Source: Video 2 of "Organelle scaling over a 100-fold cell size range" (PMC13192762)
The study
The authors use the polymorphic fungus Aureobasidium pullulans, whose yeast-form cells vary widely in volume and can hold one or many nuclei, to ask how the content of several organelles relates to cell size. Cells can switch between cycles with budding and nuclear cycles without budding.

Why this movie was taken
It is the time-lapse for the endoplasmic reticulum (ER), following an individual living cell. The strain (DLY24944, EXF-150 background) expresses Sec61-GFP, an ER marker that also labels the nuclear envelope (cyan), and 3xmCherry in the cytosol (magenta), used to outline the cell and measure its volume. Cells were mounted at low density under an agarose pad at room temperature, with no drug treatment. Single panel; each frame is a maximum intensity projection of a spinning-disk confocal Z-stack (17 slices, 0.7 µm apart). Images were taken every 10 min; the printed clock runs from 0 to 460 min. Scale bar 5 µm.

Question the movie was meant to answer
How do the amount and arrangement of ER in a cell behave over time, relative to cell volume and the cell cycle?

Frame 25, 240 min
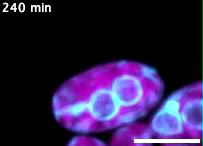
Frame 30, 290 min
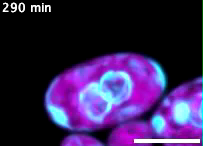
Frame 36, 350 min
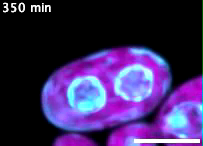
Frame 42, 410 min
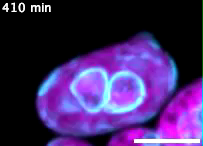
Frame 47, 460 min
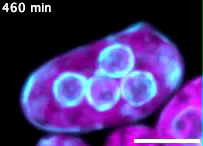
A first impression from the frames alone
Both nuclei fill with cytosolic mCherry above the surrounding level while their envelopes still look closed. At 400 min both nuclei are mCherry-poor. At 410 min both interiors are clearly mCherry-rich inside thin, smooth, enlarged Sec61 outlines, and by 420 min four daughters have lost the excess. The timing fits partly open mitosis, in which pores become leaky while the membrane stays largely continuous, as known in Aspergillus. Simple equilibration should only bring the nucleus up to the cytosolic level. The excess may arise because an opened nucleus holds no vacuoles, mitochondria or ER to exclude the probe, or because less ER lies over it. Both nuclei change in the same frame, so a signal in the shared cytoplasm is probable.

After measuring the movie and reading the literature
Cytosolic red protein enters fungal nuclei at division
In one fungal cell, in the last image before its two nuclei divided, a large red protein normally kept out of nuclei appeared inside both of them, slightly brighter than the surrounding cytosol, while their membrane outlines still looked closed; the excess itself was seen in only one image.

What cannot be tested comes first. These are maximum projections every 10 min, without a pore, DNA or nuclear-cargo marker, so neither true nuclear concentration nor the route of entry can be decided.

The first reader's observation stands. This strain's triple mCherry is normally kept out of nuclei. At 400 min both nuclei read 0.7 of nearby cytosol; at 410 min both read 1.21-1.25 in three measurements, inside smooth Sec61 outlines that look closed. A cruder segmentation gave only 1.06-1.13. At 420 min there are four nuclei. Sec61 signal inside the nuclei fell meanwhile, so green spill is unlikely, although most nuclear pixels are clipped in blue and escape my channel check.

How unusual is it? Among 29 nuclei measured between divisions, 27 read below 1, but two read 1.13 and 1.11, each beside a partner near 0.8. Overlying cytosol probably did that. So a single nucleus slightly above cytosol is not proof of filling. What sets 410 min apart is that both nuclei rise together, which occurs in none of the 14 other two-nucleus frames, and to the highest values. Nor is the later loss clean: 1.11 persists in one daughter at 420 min, and one nucleus reads 1.12 at 460 min. Cytosol red drops at 410 min but does not recover, so it is no evidence of transfer.

Repeats are limited. At this cell's first division exclusion weakens to 0.9-1.0 without an excess. In Video 3 the nuclear holes vanish at the mitosis marked in Fig. 5F, the strongest such frame of 31. At nine marked mitoses in Videos 1 and 4 my measure found nothing distinctive; a few look similar by eye.

The best explanation is a semi-open mitosis, in which the barrier opens while most membrane stays. Barrier loss in this cell is likely; pores as the route are inferred; an excess above cytosol is about even odds, and its proposed cause, more open space in an organelle-free nucleus, is untested. Simultaneity is known only to 10 min.

The source paper marks mitoses but neither plots nor mentions nuclear mCherry in the figures and passages examined. The nearest paper opened, on Aspergillus, already describes partial pore opening with a largely intact envelope and synchronous dispersal of nuclear cargo. Two earlier A. pullulans papers could not be found and may cover this case. What remains is a probable new case of a known kind, with a one-frame hint of excess.

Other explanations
1. Local gap or rupture of the envelope: about 20%; a small gap would be invisible here. 
2. Cytosol above or below the nuclei, or nuclei shifting in depth: about 15% for the whole event, about 35% for the part above cytosol. For: it probably explains 1.13 and 1.11 at 310 and 340 min, when only one of two nuclei changed, and 1.12 at 460 min. Against: at 410 min both change together, to the highest values, and nearby cytosol has become dimmer (99th percentile 161 against nuclear bright tenths of 191-201). 
3. Binding or active accumulation of 3xmCherry: about 10% as cause of the excess; for: zoned signal; against: no excess at the first division. 
4. Bleed-through, clipping or compression: about 5%; Sec61 moves the opposite way, but the additivity check does not reach the clipped pixels. 
5. Fully open mitosis: under 5% at 410 min, where outlines persist; at 220 min the Sec61 shapes are small and irregular, so brief remodelling is not excluded.

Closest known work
Nearest opened: PMC4492595 (passages), Aspergillus nidulans. Semi-open mitosis: pores partly disassemble, envelope largely intact, NLS-DsRed disperses from all nuclei and returns in G1, in multinucleate cells that cycle synchronously. Same: transient loss of the barrier with membrane kept. Differs: species, and a nuclear cargo leaving instead of a cytosolic protein entering. Left as new: the A. pullulans case, and a possible brief excess above cytosol (one frame). 
PMC8834467 (passages): Dictyostelium, free diffusion with persistent envelope and partial pore disassembly; same principle, distant organism. 
PMC13131616 (passages) and PMC12247967 (passages): same lab, same fungus; the passages give nuclear delivery to buds and 3xmCherry design, no nuclear entry. 
Search summaries only, not opened: PMC10216430 (Dictyostelium envelope permeability), PMC3691152 (Aspergillus ER in mitosis). 
Petrucco 2024 and 2025 on A. pullulans nuclei are cited there but were not found and may already describe this.

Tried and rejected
Automatic bright-blob search: peaks at cell edges and neighbours. Whole-cell texture series: from about frame 41 the touching bright neighbour enters, so spread and maximum values are unusable. Hole-loss score: Video 3 rank 1 of 31; in Video 2, 220 min rank 4 of 47 but the visible 410 min event only rank 9, while 0, 140 and 360 min rank higher without division; no discrimination in Videos 1 and 4, so its silence is not evidence of absence. Automatic ring detection: 7 of 52 non-mitotic values exceed 1; some circles (20, 300, 310, 320, 360 min) sat on cytosol, so those were re-measured by hand, where 2 of 29 remain above 1. Withdrawn from my first report: that projection could not raise a nucleus above cytosol, and that the fall in cytosol red supports transfer.

